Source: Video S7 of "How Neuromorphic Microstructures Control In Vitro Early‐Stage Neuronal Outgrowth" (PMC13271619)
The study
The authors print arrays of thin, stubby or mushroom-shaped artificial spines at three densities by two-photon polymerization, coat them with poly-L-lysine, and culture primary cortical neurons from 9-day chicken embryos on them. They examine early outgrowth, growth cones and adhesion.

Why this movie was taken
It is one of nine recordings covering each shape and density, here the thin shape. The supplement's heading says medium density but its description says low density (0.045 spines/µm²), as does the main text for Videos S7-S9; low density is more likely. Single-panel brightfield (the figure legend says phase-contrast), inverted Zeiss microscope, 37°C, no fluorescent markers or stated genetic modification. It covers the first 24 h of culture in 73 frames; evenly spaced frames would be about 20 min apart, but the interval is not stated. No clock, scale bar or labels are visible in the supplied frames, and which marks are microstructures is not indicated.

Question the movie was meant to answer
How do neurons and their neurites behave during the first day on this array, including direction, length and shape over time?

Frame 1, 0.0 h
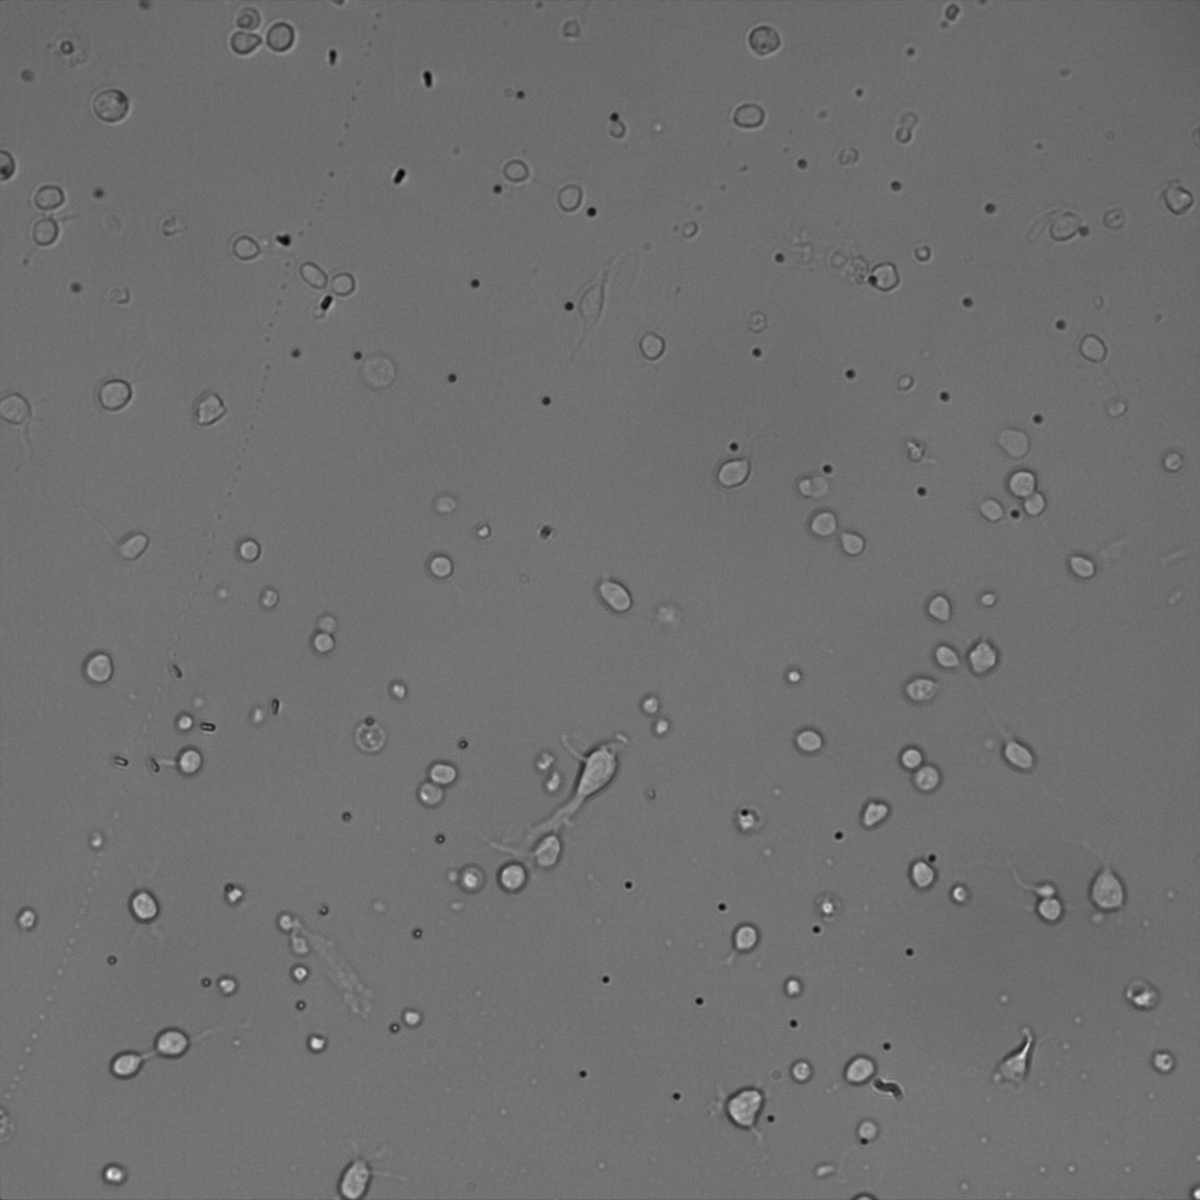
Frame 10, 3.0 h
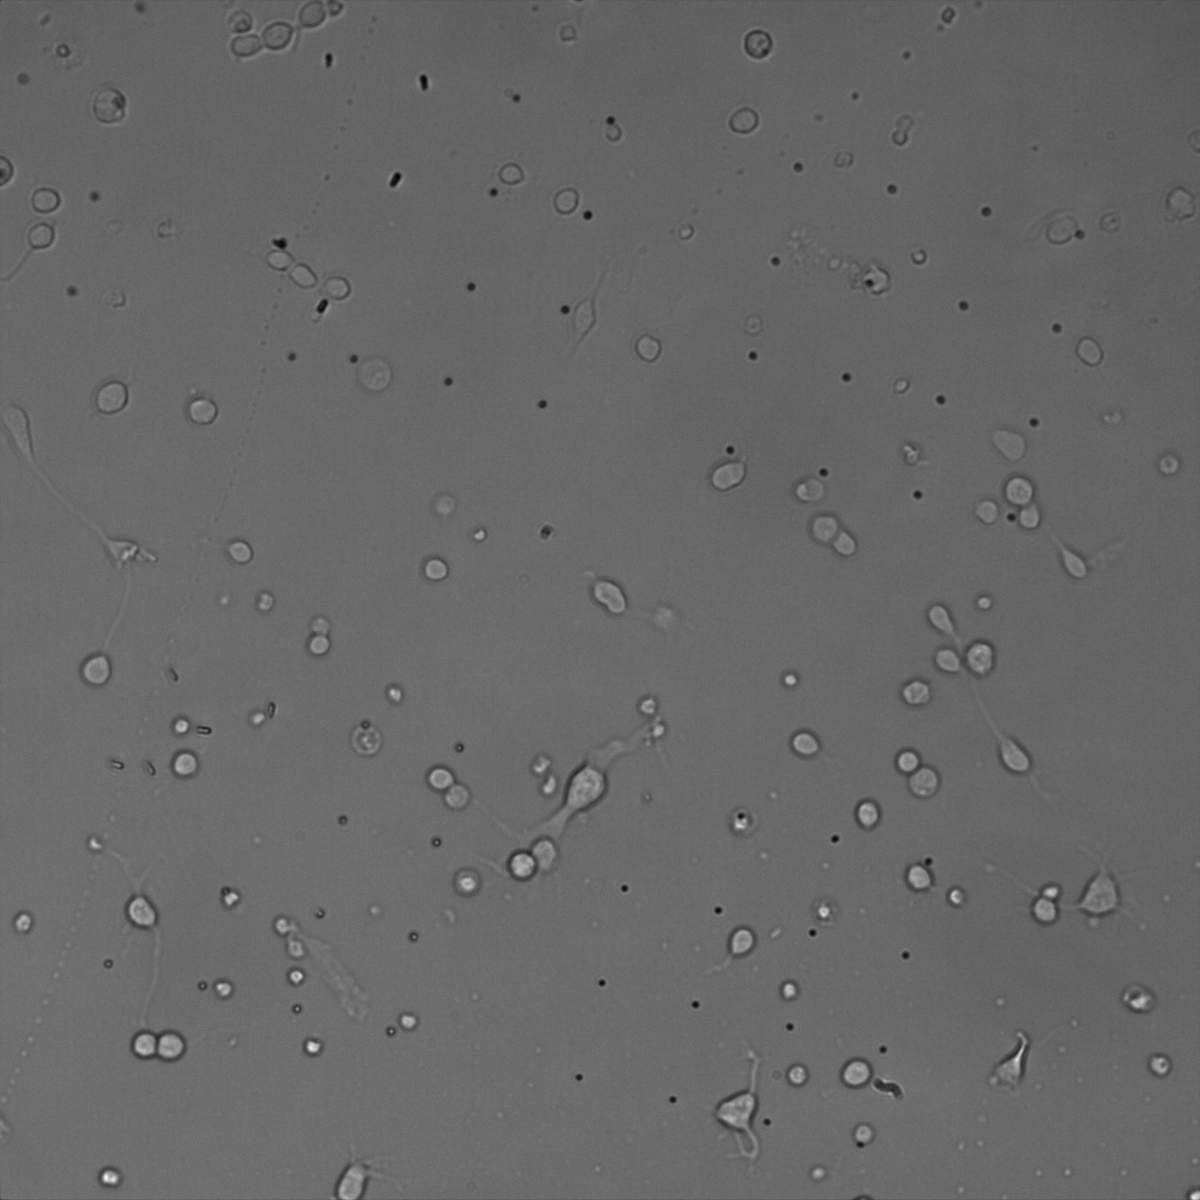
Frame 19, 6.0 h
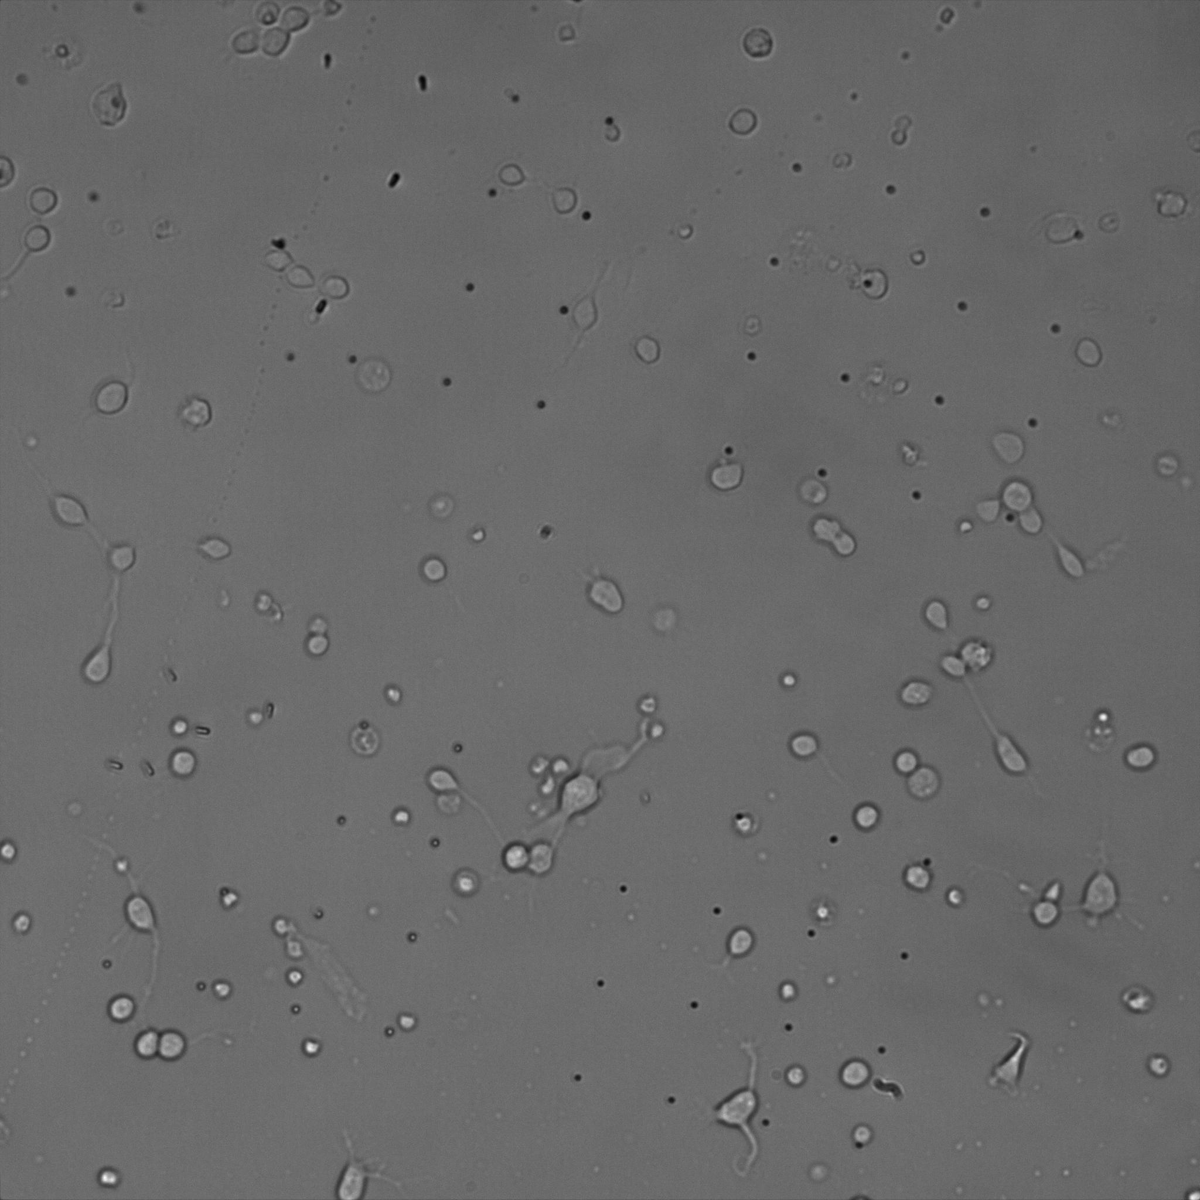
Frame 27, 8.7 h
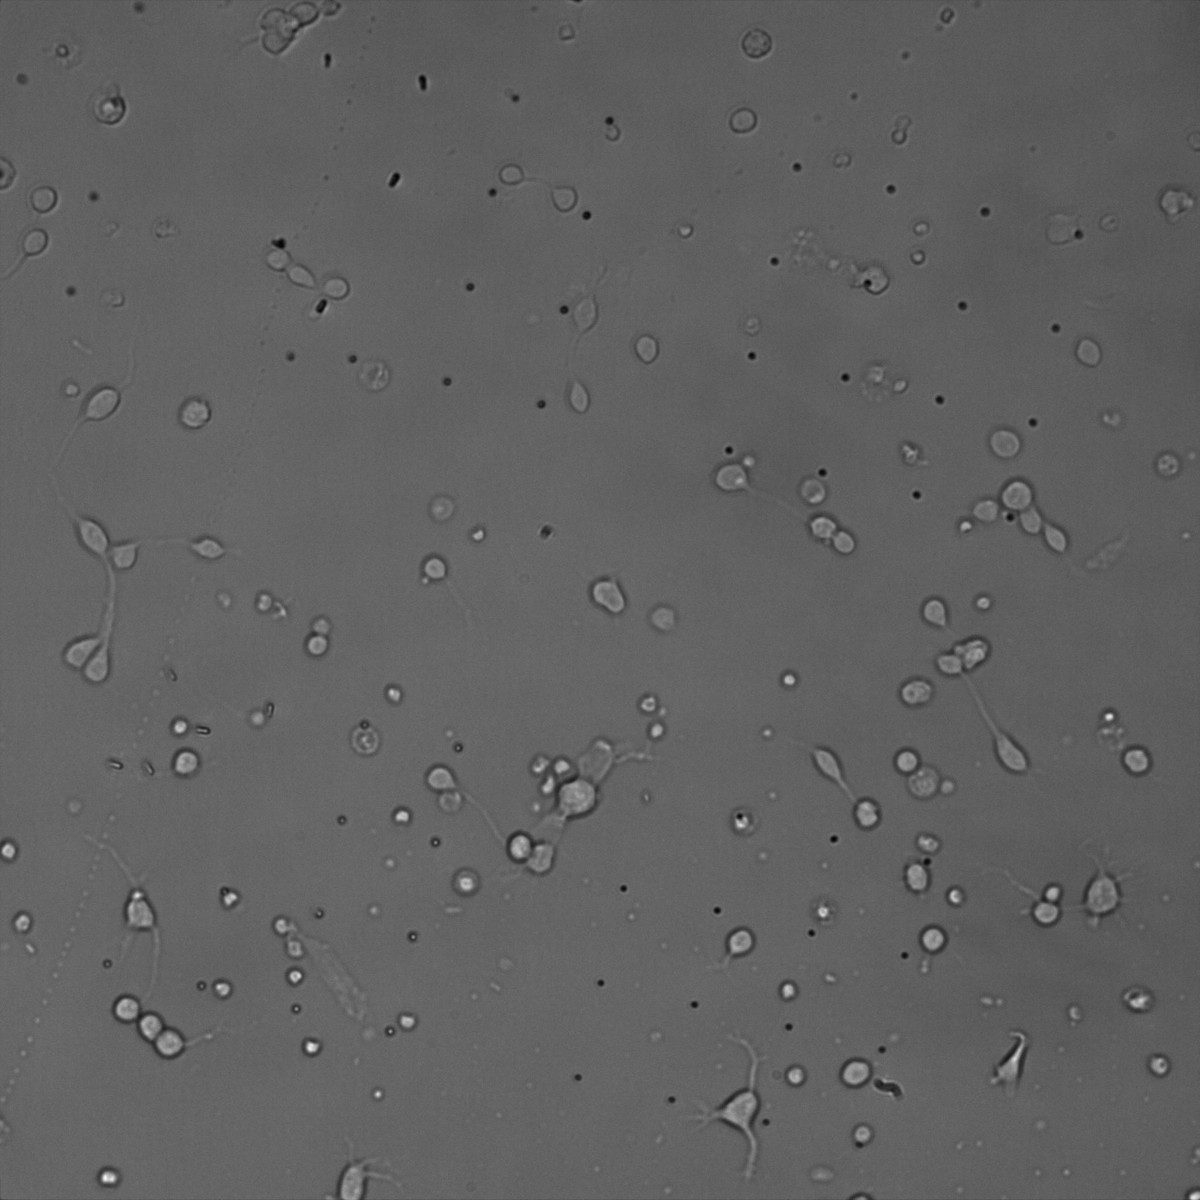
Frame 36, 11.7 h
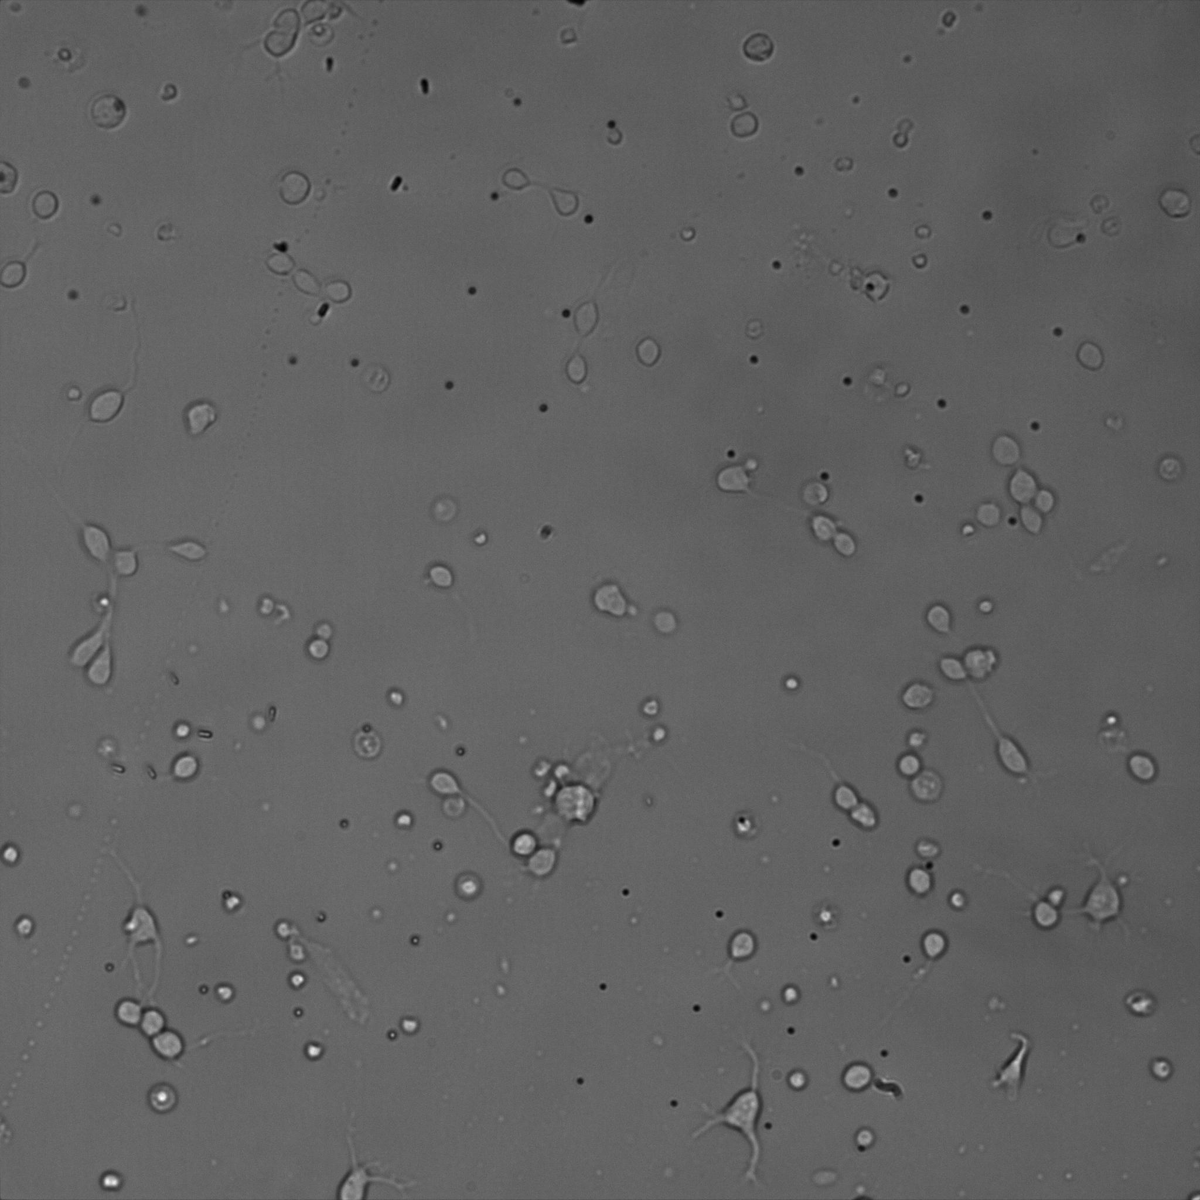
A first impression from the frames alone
A round soma creeps toward a probable spine and ends beside it, after another soma has docked on it. Seen: the round target starts about one and a half to two soma diameters from the nearest dark dot. The teardrop neuron travels along its neurite and docks on it by 9.3 h. The pair then turns from oblique to nearly upright, and the target ends touching or almost touching the dot by 22-24 h. The dot keeps its place relative to neighbouring dots, so field drift does not explain the approach. Inference: the incoming cell's pull may swing the target until the spine catches it, or the target may adhere to the spine. The notes tested neurite guidance but not soma settling on spines. It is one case, distances are judged by eye, and chance rotation is a real alternative.

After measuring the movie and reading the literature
A nerve cell drifting to a pillar: probably chance
One nerve cell really does creep about 6 micrometres and end beside a tiny printed pillar after another cell docks on it, but in three movies tracked cells did not approach pillars detectably more often than imaginary pillars placed at random.

Does a neuron's cell body creep to an artificial spine and settle there after another cell docks on it?

Three needed tests are missing. I did not measure whether other docked pairs, away from pillars, swing in the same way. Shifted virtual lattices replaced a real flat control. Bright-field images cannot show adhesion.

The event itself is real, in one pair. The dark dots form square lattices with a 97 px repeat, matching the 30 µm low-density pitch, so the dot is a printed pillar. After registration, the target's centre stays 13.2-13.3 µm from the pillar for nine hours, then closes to about 5.8 µm over fifteen hours, with reversals. A second segmentation ends near 6.9 µm. The cell rim nearly or just reaches the pillar halo.

The approach begins at docking. The incoming cell body then stays nearly still while the pair axis turns from 46° to 87° and the centres tighten from 10.2 to 8.0 µm. The target slides sideways first and heads down to the pillar only in the last eight hours. I read this as the pair rearranging itself. The geometry is seen; the force behind it is untested.

Chance can explain the destination. Of 45 tracked cells that began beyond 11 µm in three low-density movies, one ended within 8 µm, against 0.73 expected with shifted lattices. That was an S8 cell. Adding the present cell, whose track was cut by a merge, makes two, inside the chance range of 0-3. The same displacement over a randomly placed lattice gives an equally good approach in 7.7% of placements. A shared pull of 0.5 µm would have been detected, but capture of a few cells would not.

Some measurements go against this reading. The net displacement points within about 20° of the pillar. Cells starting at 8-16 µm moved slightly more towards real pillars than virtual ones, not significantly (p=0.16). Twenty-three cells ended near pillars against 14.9 expected (p=0.026). In snapshots the excess is present at the first frame, strongest at frame 25 (29 vs 18), and gone at the end. It weakens among larger objects, so debris on pillars is likely but not proven. Late capture therefore remains open, at about 20%.

The source text I read covers neurites, growth cones and fixed-cell adhesion, not moving somata. Supplementary Figure S8, from this experiment, could not be displayed. The nearest paper opened shows round neurons polarising at pillar contacts; neurite tension moving cell bodies is also published. What remains new is one example, without evidence that the pillar matters.

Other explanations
1. Late capture or holding by the pillar (about 20%). For: near contact in the last hours; one S8 soma reached a pillar and is still beside it at the end (12.5 to 5.7 µm; frames); 19 of 21 cells starting under 8 µm stay there against 12.1 expected in number (p=0.026). But most null cells starting near also stay (12.1 of 14.6), so the fraction staying is barely higher. Snapshot excess: frame 1, 24 vs 16.5 (p=0.022); frame 25, 29 vs 18 (p<0.002); frame 37, 28 vs 19.2 (p=0.014); gone by frames 49-73 (p about 0.25). With area >650 px: p=0.20, 0.07, 0.29; with >800 px: 0.35, 0.57, 0.25 (frames 1, 25, 73). Smaller counts also lower the power, so debris on pillars or the pillar mask is a likely source, not a proven one.
2. Attraction from a distance (about 5%). Against: flat distance for 9 h, a two-stage path, no population shift. For: the small non-significant trend (p=0.16).
3. Drift, focus or registration artefact (about 2%). Residual about 1 px against a 20-24 px change; late contrast loss makes the end value uncertain by 1-2 µm.
4. Random soma motion unrelated to docking (about 8%). Net moves of 6 µm or more occur in 6.6% of 271 tracks. The onset at docking argues against it, from one case.

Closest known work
Nearest: PMC3681759 (opened, passages): hippocampal neurons on PLL-coated 3 µm high pillars; a round soma touching or covering pillars orients N-cadherin, Golgi and first bud to them. Same: round soma at a pillar, early culture. Differs: polarity after contact, not a soma moving to a pillar.
PMC3904852 (opened, passages): locust neurons; neurite tension exceeding adhesion moves somata into clusters. Same: cells moving through connections to others. Differs: species, days not hours, no pillars; tension is not tested here.
PMC6783273 (opened, passages): rat cortical cultures and a model with migration towards neighbours. No pillars.
PMC5180168 (opened, passages): DRG neurons on micropillars; the passages returned contain no soma tracking.
PMC3062553 (not opened; abstract opening only): soma translocation and adhesion turnover.
Left as new: only the single example of a docked pair ending beside an isolated pillar, with no evidence that the pillar matters.

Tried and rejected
A Fourier search for the array found no lattice peaks; direct dot fitting found it in offset blocks. The first block-fit script crashed. The excess of objects near pillars looked like preferential settling; it weakened with larger size cuts. The incoming cell's track in a check stalled, so its pair angles were discarded and a check replaces them. High- and medium-density movies were not opened: at 4 or 10 µm pitch a soma is always close to a pillar. Not run: swing of other docked pairs, a flat-area control, a per-movie population test.

